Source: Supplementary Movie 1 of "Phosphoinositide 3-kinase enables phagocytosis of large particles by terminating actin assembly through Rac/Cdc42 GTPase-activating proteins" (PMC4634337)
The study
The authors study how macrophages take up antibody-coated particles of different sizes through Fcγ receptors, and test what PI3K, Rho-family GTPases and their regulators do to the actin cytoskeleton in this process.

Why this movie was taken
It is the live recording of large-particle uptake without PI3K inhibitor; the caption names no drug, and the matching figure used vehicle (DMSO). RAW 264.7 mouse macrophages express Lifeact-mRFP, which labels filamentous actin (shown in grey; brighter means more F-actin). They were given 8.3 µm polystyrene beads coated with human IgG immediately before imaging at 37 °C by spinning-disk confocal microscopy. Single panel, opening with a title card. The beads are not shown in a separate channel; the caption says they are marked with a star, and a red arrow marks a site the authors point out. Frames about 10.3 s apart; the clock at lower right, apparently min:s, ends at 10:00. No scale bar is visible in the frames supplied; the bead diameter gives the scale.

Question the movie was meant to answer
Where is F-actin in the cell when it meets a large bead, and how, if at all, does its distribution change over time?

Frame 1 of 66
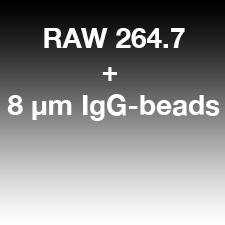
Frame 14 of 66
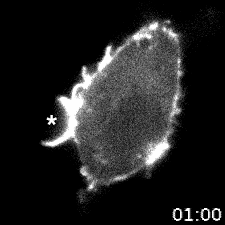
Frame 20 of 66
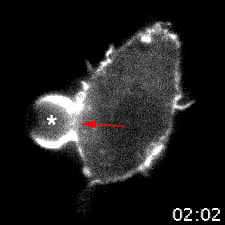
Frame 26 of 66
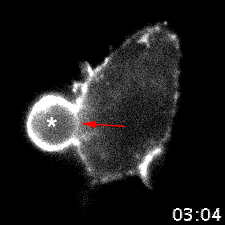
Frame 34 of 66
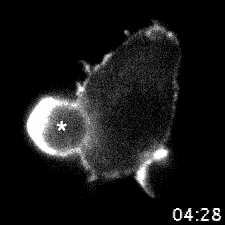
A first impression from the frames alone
Actin leaves the cup base while the arms are still only partly around the bead. Seen: at 1:00-1:10 a saturated F-actin band lines the base. It is patchy at 1:31 and haze by 1:52-2:02, while both arms stay saturated and keep extending; the outer pole is bridged only from about 2:33. So one receptor-engaged contact holds an actin-losing zone and an actin-gaining zone a few micrometres apart, before visible closure. Established: Fcγ receptor cups use Rac/Cdc42-driven branched actin, and large targets need PI3K. Inference: nucleation is switched off locally at the base although IgG contact continues, rather than clearance being a result of sealing.

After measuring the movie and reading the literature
Actin thins under bead before cup closes
In one macrophage wrapping a large antibody-coated bead, the bright actin where it first touched the bead dims while the wrapping arms are still growing, which is the main result that the source paper itself reports.

When a macrophage meets a bead 8.3 µm wide, actin must push membrane around the far side. The first reader noticed that actin at first contact seems to disappear while the arms still grow. I first state what could not be tested: one Lifeact plane with a clipped display cannot show whether nucleation stopped, and it does not show an early net loss. From 1:00 to 2:02 the tracked base band fell 20%, exactly as much as the cytosol.

What is seen, in 1 of 1 starred cup, is opposite behaviour. The saturated band at the base thins from 7.2 to 0.1 px while the arms keep or gain thickness and the outer pole is dark, at 43 of 255. The pole fills at about 2:44-3:04, so dimming starts 40 to 80 seconds before visible closure. Uniform defocus does not explain this: blurring the first frame enough to erase base saturation erases the arms as well. Local tilt remains possible, since the base broadens as it dims, and haze over the bead shows actin advancing out of plane. Near-complete clearance comes only minutes after in-plane bridging, with the base close to cytosol at the last frame.

A second cup in the same cell also dims at its base beside a saturated flank, so 2 of 2 cups agree, but it re-brightens later and its bead moves. In the one cup of the PI3K-inhibited movie the band stays saturated to the end, although it thins by about a third. The Tiam1 movie could not be scored.

Local switch-off of assembly is the best explanation, on the paper's evidence rather than this movie's. The active Rac/Cdc42 probe leaves the base with actin, both persist when PI3K is blocked, and silencing the GTPase-activating proteins leaves actin-rich stalled cups. Some fixed large-bead cups at 8 min still carry actin along the contact, so timing varies. PI(4,5)P2 depletion and myosin-II are named as further contributors elsewhere.

The phenomenon is not new. The authors' red arrow marks this site, the caption calls it disassembly, the text says early sites dismantle while pseudopods advance, and Fig. 1a appears to show this cell. The nearest known paper is therefore the source. What is left is timing in one cup and a caution: much of the absolute loss follows in-plane bridging. An unclipped volume series with a membrane marker would settle it.

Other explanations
1. Consequence of sealing: about 0.1 for the start of dimming, because the pole was 43 when the base had left saturation. Caveat: haze over the bead rose 0 to 114 by frame 20, so actin was advancing out of plane. Most absolute loss follows in-plane bridging, so sealing may contribute to the later phase.
2. Uniform defocus: tested and rejected as the sole cause. Blurring frame 14 enough to remove base saturation (sigma 3 px) also removed all arm saturation, whereas real arms thickened. Local tilt of the base out of plane is not excluded (about 0.2 as contributor): the base broadens and arm edges soften from 2.0 to 2.5 and 2.3 to 3.2 px.
3. Fade (bleaching or probe redistribution): matches the early fall at the base in size (20% and 20%), but does not explain growing arms. It leaves relative redistribution without proof of early disassembly.
4. Clipped display: hides the true starting base and arm values, so the size of the contrast is unknown; it does not create the opposite directions.
5. PI(4,5)P2 depletion, calcium-dependent severing or myosin-II-driven disassembly: compatible, not separated here.

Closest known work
PMC4634337 (opened; nearest, the source): same movie, same phenomenon and same switch-off idea, tested with PI3K inhibition, a Rac/Cdc42 probe and RhoGAP silencing. Left as new: only frame-by-frame timing in one cup.
PMC10399989 (opened at passages): states that PLCγ and PI3K deplete PI(4,5)P2, promoting actin disassembly at the cup base, citing Scott et al. 2005 (not found or opened). Same clearance, different upstream cause.
PMC8585483 (opened at passages): myosin-II inhibition slightly raised F-actin at the cup base (p = 0.04), suggesting myosin-II promotes base disassembly; deformable targets.
PMC13142426 (opened at passages; later preprint): RAW 264.7 cups pass from basal podosomes to a ring from about 50% engulfment, then a cap after closure; 3D, deformable targets.
PMC6425032 (opened at passages): adhesions disassemble rapidly during movement of the frustrated-phagocytosis actin wave; flat-surface analogue.
PMC12111861 (abstract only): Fcγ receptor actin waves separating inside from outside.

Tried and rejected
Fixed base box: withdrawn for late frames because the bead moves into it; replaced by a tracked sector, whose bead path is an assumed straight line between frames 26 and 40. A fitted bead circle drifted because saturated arms bloom inward, so a fixed centre was used for frames 14-26. Clipped-Gaussian fits after frame 26 were unstable in two row sets and not used. Base inner-edge width mostly returned no values, so it cannot test focus; a synthetic blur test was run instead. Two scripts failed and were corrected. The Tiam1 movie could not be scored because of irregular cups and added ruffling. Repeated frames: only the title card repeats.

